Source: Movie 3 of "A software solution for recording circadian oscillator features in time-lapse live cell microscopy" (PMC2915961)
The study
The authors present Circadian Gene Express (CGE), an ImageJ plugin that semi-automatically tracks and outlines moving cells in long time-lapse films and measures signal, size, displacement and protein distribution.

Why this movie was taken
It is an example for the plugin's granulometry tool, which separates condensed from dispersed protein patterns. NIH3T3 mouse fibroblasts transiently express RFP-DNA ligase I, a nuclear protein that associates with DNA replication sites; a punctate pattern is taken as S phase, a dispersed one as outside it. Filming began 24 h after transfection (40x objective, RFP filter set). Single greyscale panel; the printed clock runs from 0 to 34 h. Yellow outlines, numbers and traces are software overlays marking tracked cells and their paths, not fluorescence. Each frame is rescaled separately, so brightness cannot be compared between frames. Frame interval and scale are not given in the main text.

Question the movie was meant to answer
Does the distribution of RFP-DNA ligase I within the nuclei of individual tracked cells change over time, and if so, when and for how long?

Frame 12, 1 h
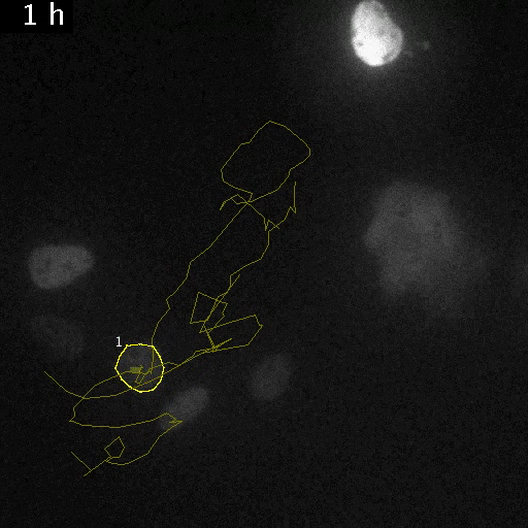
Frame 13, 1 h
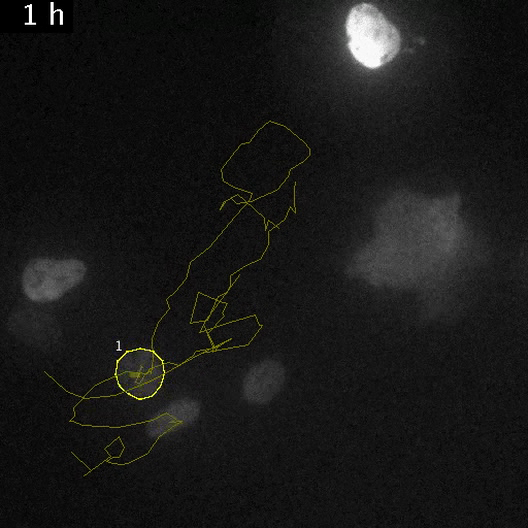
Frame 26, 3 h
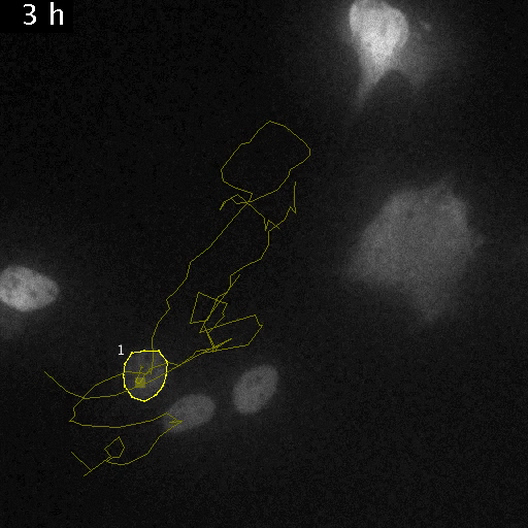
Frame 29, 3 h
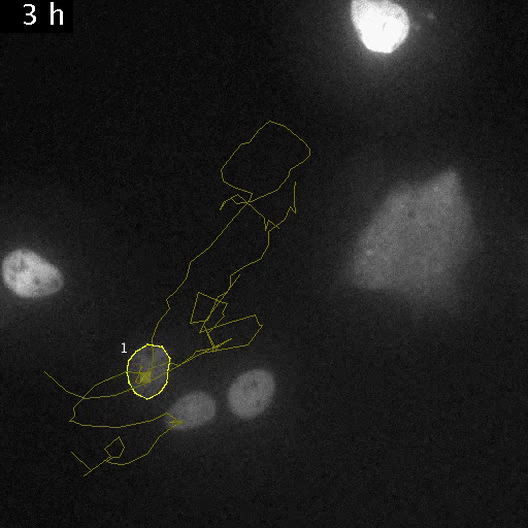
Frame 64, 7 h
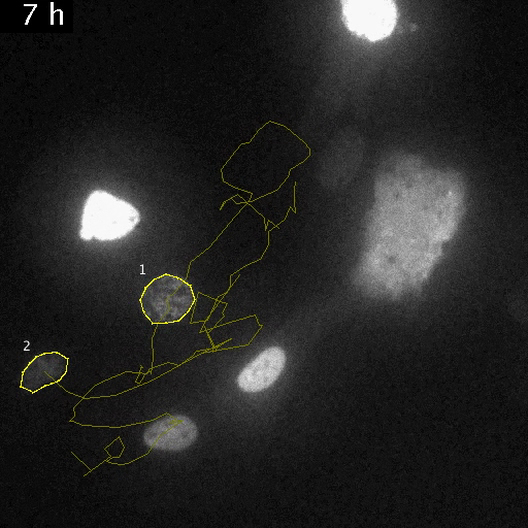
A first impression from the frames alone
Cell fate appears graded by ligase level: dim cells show short focal phases and divide, brighter ones stay clumped, leak or collapse. Frames: dim cells 1 and 2 have resolvable foci for about six and five hours and then divide (cell 1 very probably). Brighter cell 3 keeps coarse clusters for at least nine hours, and the brighter oval nucleus is clumped for about fourteen, neither with a visible division. The brightest nuclei leak, and one collapses. Inference: excess ligase, which binds PCNA, may slow replication or compete with other PCNA partners, so the marker may lengthen the phase it reports. The sample is a handful of cells, and transfection load or light damage could covary.

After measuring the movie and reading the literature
Dim cells divide, bright ones do not: confounded
In this film the two dim tracked cells divide and none of six brighter cells is seen to, but most of those that could be measured at the start began no brighter than a cell that later divided, so the film cannot show that the marker protein decides a cell's fate.

The tests that could decide this finding, inert RFP, a PCNA-binding mutant, EdU and fixed exposure in many cells, cannot be run on this film. What follows is description of eight cells.

NIH3T3 cells carrying red-tagged DNA ligase I were imaged every 30 min (69 images). The first reader saw fate graded by ligase level. As a late association this holds: 2 of 2 dim tracked cells divide, and 0 of 6 others are seen to. Cell 1's daughters are visible at 27 h and four small nuclei are present at 31.5 h. Cells 1 and 2 have clear foci for about four to five hours. Two brighter nuclei stay clumped: cell 3 from 22 to about 30 h, after which glare hides it, and the oval from 10.5 h to near 32 h. Three bright nuclei leak and mostly refill within 0.5-1.5 h, as transient envelope rupture would do (inferred).

As a graded cause it does not stand. Of four non-dividing nuclei measurable at 0 h, three were at 0.56, 0.8 and 1.1 of cell 1, and only one was far brighter. Level does not separate outcomes: oval and cell 3 clump at about twice cell 1, while the lower nucleus leaks an hour after being measured at that level. A bright nuclear pair also fragments in Movie 1, without ligase (n=1).

Some measurements go against my preferred reading of stress plus accumulation in non-dividing cells. In the oval, cell 3 and the lower nucleus, brightness rose before the change, as ligase dose would predict. The oval shrank while clumping, but its apparent signal plateau does not survive scaling to cell 1. A noise test left the oval's clumps visible at cell 1's brightness, so the pattern difference is real. I therefore hold the preferred explanation at about 45%, and ligase-prolonged S phase at about 15%. In NIH3T3, canonical PCNA-binding boxes did not block another PCNA client's foci, while PIP degrons did.

The paper's text gives about 6 h for each tracked cell, but Figure 4F keeps cell 3 raised for about 9 h, plotted without comment. Expression and fate are not discussed in what I read. The nearest known statement is a review's caution that PCNA overexpression can disturb the cycle. What is left is a small confounded example with another marker: a weak lead.

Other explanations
1. Excess ligase occupies PCNA and prolongs S phase (about 15%). For: 2 of 2 long-clumped cells at about twice cell 1, rise precedes clumping. Against: n=2; the oval's 20 h reticular pattern in a shrinking nucleus is not clearly replication foci; in NIH3T3, canonical PIP boxes (Fen1, p15PAF) did not block pol eta foci after UV, while PIP degrons did (PMC3973308; different readout).
2. Light damage or plasmid toxicity scaling with brightness (about 25%). For: leaks and puncta are in the brightest cells; authors report poor condition and death with drugs plus excitation every 30 min. Against: no exposure control; overlaps the best explanation.
3. Chance among eight cells, or display/glare artefact (about 15%). For: tiny sample, clipping, glare on cell 3 after 24 h. Against: twofold within-frame differences exist before clipping.
The leaks taken alone look like transient nuclear-envelope rupture: fall and refill within 0.5-1.5 h. No envelope marker, so inferred.

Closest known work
Nearest, opened: PMC12580303, review: PCNA overexpression affects cell-cycle progression, perhaps by sequestering partners; foci can also mean repair; low-magnification widefield (below 20x) can miss early-S foci. Same: an overexpressed replication marker may disturb the cycle. Left as new: only a small, confounded example with ligase I.
PMC5464964 (opened): endogenous PCNA tag offered instead of overexpressed reporters. Different protein.
PMC3973308 (opened): NIH3T3; PIP degrons, not canonical PIP boxes, block pol eta foci. Bears against the mechanism; ligase I and S-phase length not tested in passages read.
PMC2104529 (opened): ligase I fusions at replication foci in mammalian cells; overexpressed background may hide foci.
PMC8257781 (search result only): wide expression spread after transient transfection.
PMC9617480 (search result only): nuclear-envelope rupture in mouse fibroblasts.
Easwaran et al. 2005 (cell-cycle markers) was not found in the search and not read.

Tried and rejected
- Detection bias (noise hides clumps in dim cells): oval crops scaled to cell 1's brightness with added noise still look clumped at 10.5-15.5 h. Rejected for that pattern, by eye; the texture index did not separate clumped from smooth cleanly because trace lines cross the nucleus. Fine early-S foci may still be missed.
- Oval signal plateau as proof of compaction: withdrawn, since it does not survive scaling to cell 1.
- Repeated frames: present, harmless.
- A round bright upper-left cell (24.5-26.5 h; signal drops about 83% at 27 h) as a bright dividing counterexample: identity broken at the frame edge, no daughters seen, not used or counted.
- Automatic tracking of cells 1 and 2 failed; hand-read positions used.
- Origin of cell 3 at 15.5 h unresolved, so its earlier history and level are unknown.

